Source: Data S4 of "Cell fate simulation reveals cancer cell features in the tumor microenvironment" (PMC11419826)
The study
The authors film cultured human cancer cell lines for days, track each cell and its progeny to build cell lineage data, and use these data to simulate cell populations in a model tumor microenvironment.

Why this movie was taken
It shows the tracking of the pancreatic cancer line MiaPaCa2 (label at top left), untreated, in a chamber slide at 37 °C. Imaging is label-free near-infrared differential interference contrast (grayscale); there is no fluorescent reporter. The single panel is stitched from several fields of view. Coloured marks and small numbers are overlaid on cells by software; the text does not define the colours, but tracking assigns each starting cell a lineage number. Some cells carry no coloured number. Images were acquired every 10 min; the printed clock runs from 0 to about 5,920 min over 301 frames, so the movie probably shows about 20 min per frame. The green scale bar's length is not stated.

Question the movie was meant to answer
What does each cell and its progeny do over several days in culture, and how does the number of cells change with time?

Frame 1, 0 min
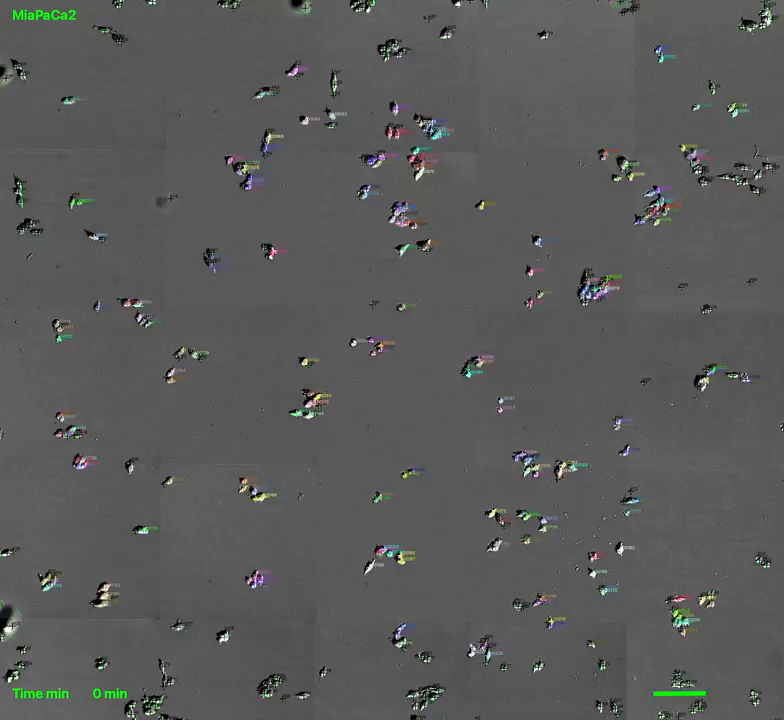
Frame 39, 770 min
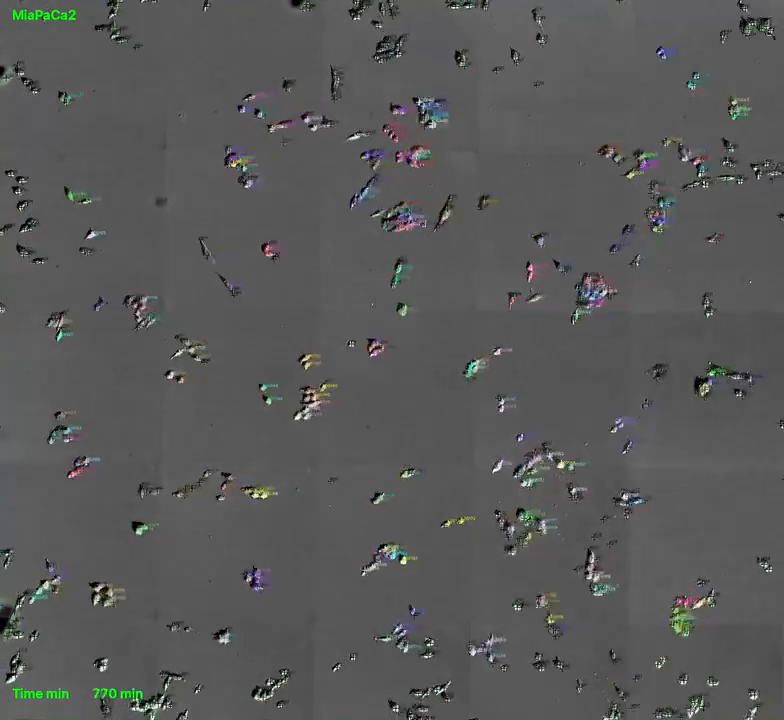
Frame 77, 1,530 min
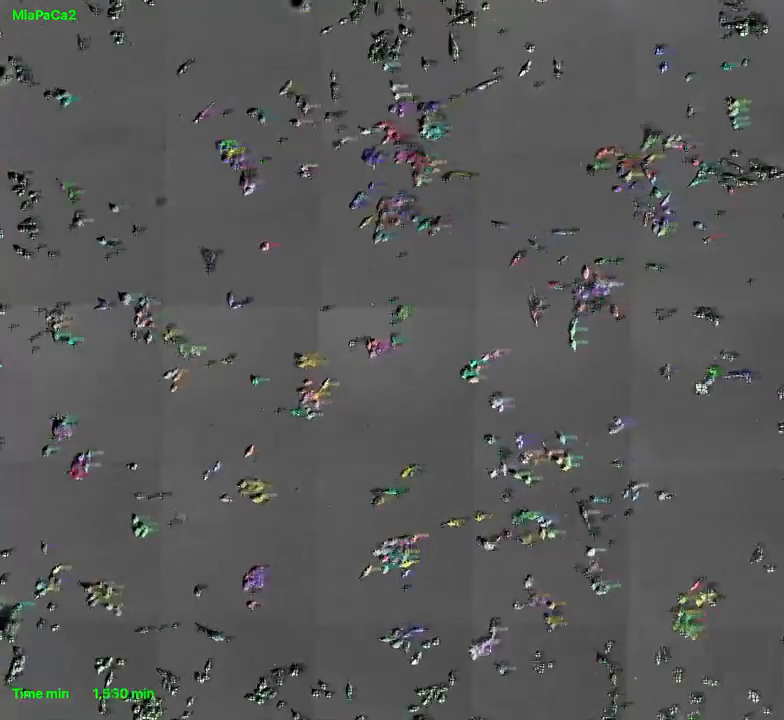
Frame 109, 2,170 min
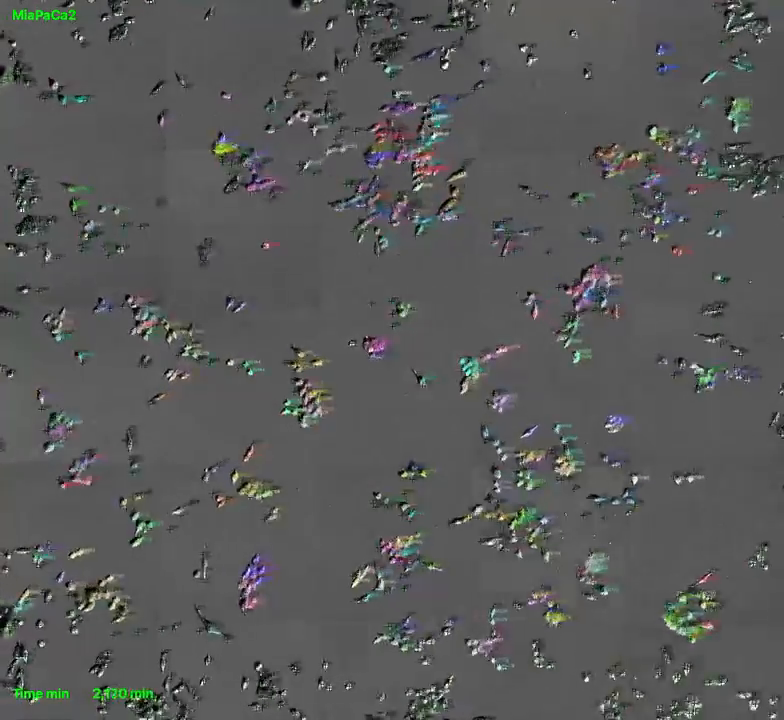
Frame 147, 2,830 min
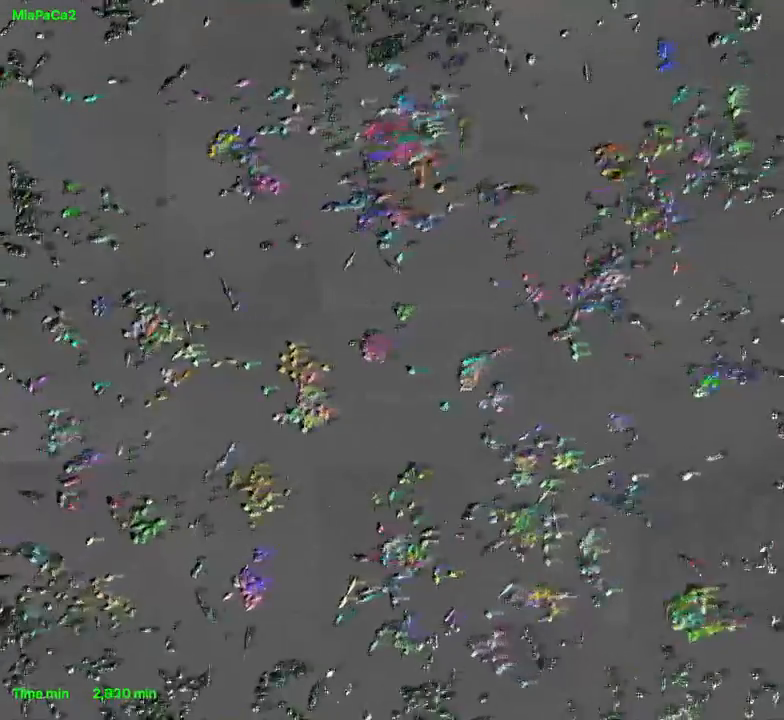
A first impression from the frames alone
Compact, apparently idle founders start late and then found a coherent patch. Two small bright cells hold nearly the same shape and place from frame 1 to about frame 39 (roughly 13 h). A larger clump then occupies the site by about frames 43-52, and a similarly marked patch grows there and later joins the lower column. The notes mostly read long compactness as arrest or early death, as in the bright cell beside the small central patch, which seems to end near 750 min. Here, compact cells apparently recovered. Compactness alone therefore may not predict fate, and delayed entry into growth could add to lineage inequality.

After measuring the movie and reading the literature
Two compact founder cells divided on schedule
Two small, still pancreatic cancer cells that looked idle for 13 hours divided for the first time at about 14-16 hours, which is ordinary: of 73 other founder cells read from the authors' lineage charts, 25-28 divided even later.

Not tested: whether compact shape predicts fate across all founders. Labels hide the outlines, there is no cell-cycle marker, and no second MiaPaCa2 movie. What follows covers two founders.

The sighting is real. Two small MiaPaCa2 cells stay as two compact bodies through frame 42. They drift 2 and 8 pixels while cell 182 travels 59; another compact founder drifts 5, so stillness is not unusual. A third body appears at frames 43-44, and about four lie together by frames 54-56. No cell is seen crossing the bare surround to join. The patch keeps its tint and much later touches the lower column.

The meaning given to it, idle founders that start late and recover, is not supported. The first reader asked for lineage records, and the source supplies them: Data S2 draws a tree for each numbered founder. The upper label reads 141; the lower is blurred, probably 143. Their first mitoses are at map units 85 and 78.

I first read a map unit as 10 minutes. A labelled cell, 182, contradicted this: it divides four to five frames later than predicted. The axis runs to about 546 while the legend gives 597 time points. Scaling by that ratio fits 182 and a second labelled cell, 188, and places our founders at frames 43 and 47, where the pixels show division. First mitosis is therefore about 14.2 and 15.5 h.

Is that late? Among 73 other founders read by eye from ten of 29 pages, chosen partly by convenience, the median is 12.9 h and the interquartile range 8.2-17.1 h. Of the 73, 28 start after 143 and 25 after 141. Both founders are a little later than the median, but ordinary. Mean doubling time is 22.7 h, so a cell caught at a random cycle stage may well wait this long, and the authors' simulation includes such variation. Clearly late founders exist: lineage 94 first divides near 52 h. The two families end with about 20 and 14 tips, close to the 15-fold average.

A short pause cannot be excluded, because each cell's age at the first frame is unknown. If the lower label is 153 or 157, its first mitosis is still near 16 h. The bright contrast cell probably failed a division before dying, as lineage 124 did; that link is inferred.

Nearest opened paper: PMC4802345, which already aligns HeLa families to each founder's first division. Verdict: true sighting, most likely ordinary timing, already plotted in the source's supplement.

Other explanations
1) A real but short pause or quiescent spell before entry into growth (about 5%). For: little motion, both slightly later than median. Against: both inside the interquartile range; markedly late founders are much later (93 at 29 h, 97 at 33 h, 94 at 52 h). A short pause is not excluded, because age at frame 1 is unknown. 2) Immigrant cells (about 1%). Against: bare surround, new bodies arise in contact, same tint and labels persist. 3) Overlay or segmentation artefact (about 1%). Crosses and label smear enlarge the footprint, but separate bodies are visible at f49-56. 4) Lower cell is lineage 147, which fused with 146 at about f41 and later made only two cells (about 1%). Against: two bodies stay separate at f42 and about four exist by f55. If the label is 153 or 157 instead, first mitosis is still 15.9-16.4 h.

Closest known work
PMC11419826 (source, passages read): the same two lineages' division times are plotted; initial shape is not scored. PMC4802345 (nearest other paper, passages read): same tracking approach in HeLa; founder families vary widely and lineages are realigned to each founder's first division ('in silico synchronization'), so unequal start times are already handled; different cell line, and no compactness score in the passages read. PMC6039982 (abstract only, not opened): toxin-treated A549 pedigree trees ranked by size. Left as new: nothing beyond noting that these two still cells fall in the normal range.

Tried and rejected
One map unit = 10 min: fitted 188 but missed 182 by about 4-5 frames, so replaced by 597/546 scaling, which raises my times by 9% but not the ranks. The scaling is inferred from the legend and two cells, not stated by the authors. Immigration; overlay artefact; fusion lineage 146/147. Contrast cell beside the central patch: its label was not read, but on the scaled clock lineage 124 (mitosis f7.6, fusion f16, death f38) matches a cell that turns irregular at f7-13, is one body again by about f22-25 and loses its label between f37 and f40; if so, it failed a division rather than sitting compact until death. Two extra reference objects were lost by the tracker and not used.

